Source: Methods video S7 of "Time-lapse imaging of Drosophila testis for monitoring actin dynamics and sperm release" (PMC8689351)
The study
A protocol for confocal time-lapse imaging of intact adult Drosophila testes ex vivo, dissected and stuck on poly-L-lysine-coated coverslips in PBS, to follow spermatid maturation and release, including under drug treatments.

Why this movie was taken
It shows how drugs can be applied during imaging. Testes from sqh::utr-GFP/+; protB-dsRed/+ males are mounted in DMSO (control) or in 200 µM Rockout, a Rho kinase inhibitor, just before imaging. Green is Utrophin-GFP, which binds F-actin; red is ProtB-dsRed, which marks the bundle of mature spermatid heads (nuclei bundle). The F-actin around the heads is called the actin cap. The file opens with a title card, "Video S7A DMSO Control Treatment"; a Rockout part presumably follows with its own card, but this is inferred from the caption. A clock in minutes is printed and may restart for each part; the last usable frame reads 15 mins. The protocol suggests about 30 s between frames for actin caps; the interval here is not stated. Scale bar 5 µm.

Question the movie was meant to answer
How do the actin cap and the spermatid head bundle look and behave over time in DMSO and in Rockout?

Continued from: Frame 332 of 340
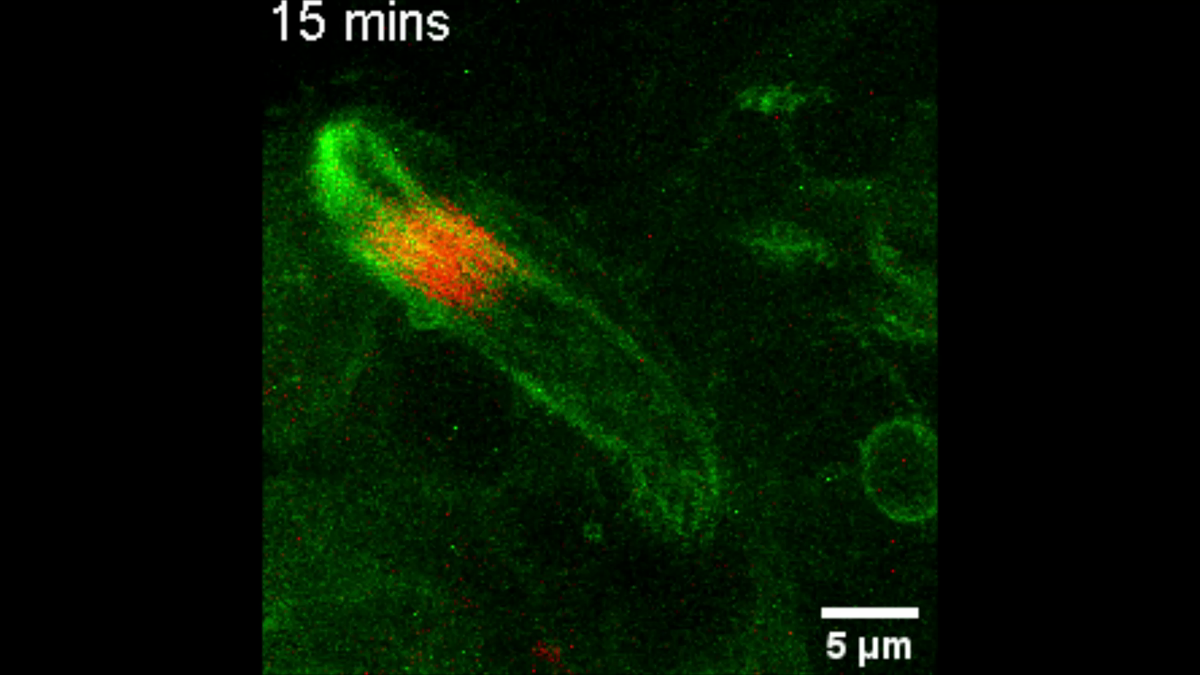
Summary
Near the base of the fly testis, the head cyst cell holds a bundle of mature spermatid heads in folds of its membrane and surrounds them with F-actin, the actin cap. Other work suggests that Rho1, formins, Rho kinase and myosin help this cap grip the heads until release.

In DMSO, Utrophin-GFP covers the tips and flanks of a mostly compact ProtB-dsRed bundle at 0 and 5 min. By 10 min cap and bundle have retreated about 11 µm tailward and the cap is a thick, lopsided hood; at 15 min it is still dense but more even. One head trails the bundle at all four times.

In Rockout, a different cyst starts tightly bundled, with actin strands ahead of the nuclei and sheaths along them. From 0 to 10 min cap and heads move together into the outline of a neighbouring round cell, by pressing in or by overlap in depth. The cap thins, and by 15 min it is a hollow loop, with thin sheaths reaching some 15 µm behind the heads. No release is visible in either cyst at the sampled times.

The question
The movie answers this partly. In both treatments the main bundle stays compact and sheathed from 0 to 15 min. Cap actin goes opposite ways: Utrophin-GFP above background more than doubles in DMSO (frames 91, 111, 131, 151) and falls by almost half in Rockout (frames 261, 281, 301, 321), where ProtB-dsRed falls by only about a fifth and the heads do not splay. This would fit a role for Rho kinase in maintaining cap actin more than in holding the heads together over these minutes. It is not proof: there is one main cyst per treatment, the caps already differ at 0 min, focus shifts, inhibition is not verified, actin in other cells changes too, and steps of 5 min would miss brief surges. The held frames add nothing.

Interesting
1. In DMSO, the cap thickened most over the interval in which the bundle retreated. The cyst cell may build actin when heads shift or push on it, but dense actin in an unrelated round cell also rose about fourfold, so focus or a response of the whole explant is an alternative. Moderate confidence that visible actin increased, low on cause. Test: z-stacks every 30 s, and pushing the bundle with a microneedle.

2. The Rockout cap loses visible F-actin and turns hollow ahead of the nuclei. Filaments may be lost without Rho kinase, or the cap may tilt out of plane, leaving a section through unlabelled acrosomal tips. Low confidence in a drug effect. Test: label acrosomes and cyst-cell membrane, image many cysts in z-stacks, and knock down Rho kinase in cyst cells, with phospho-Sqh staining.

3. In DMSO, an actin-rich lobe stays joined to the cap, travels with it, and bears a knob-ended process at 15 min. It may be a cyst-cell protrusion, or a neighbour touching the cap. Low to moderate confidence. Test: a membrane marker expressed only in cyst cells, with Arp2/3 or formin inhibition.

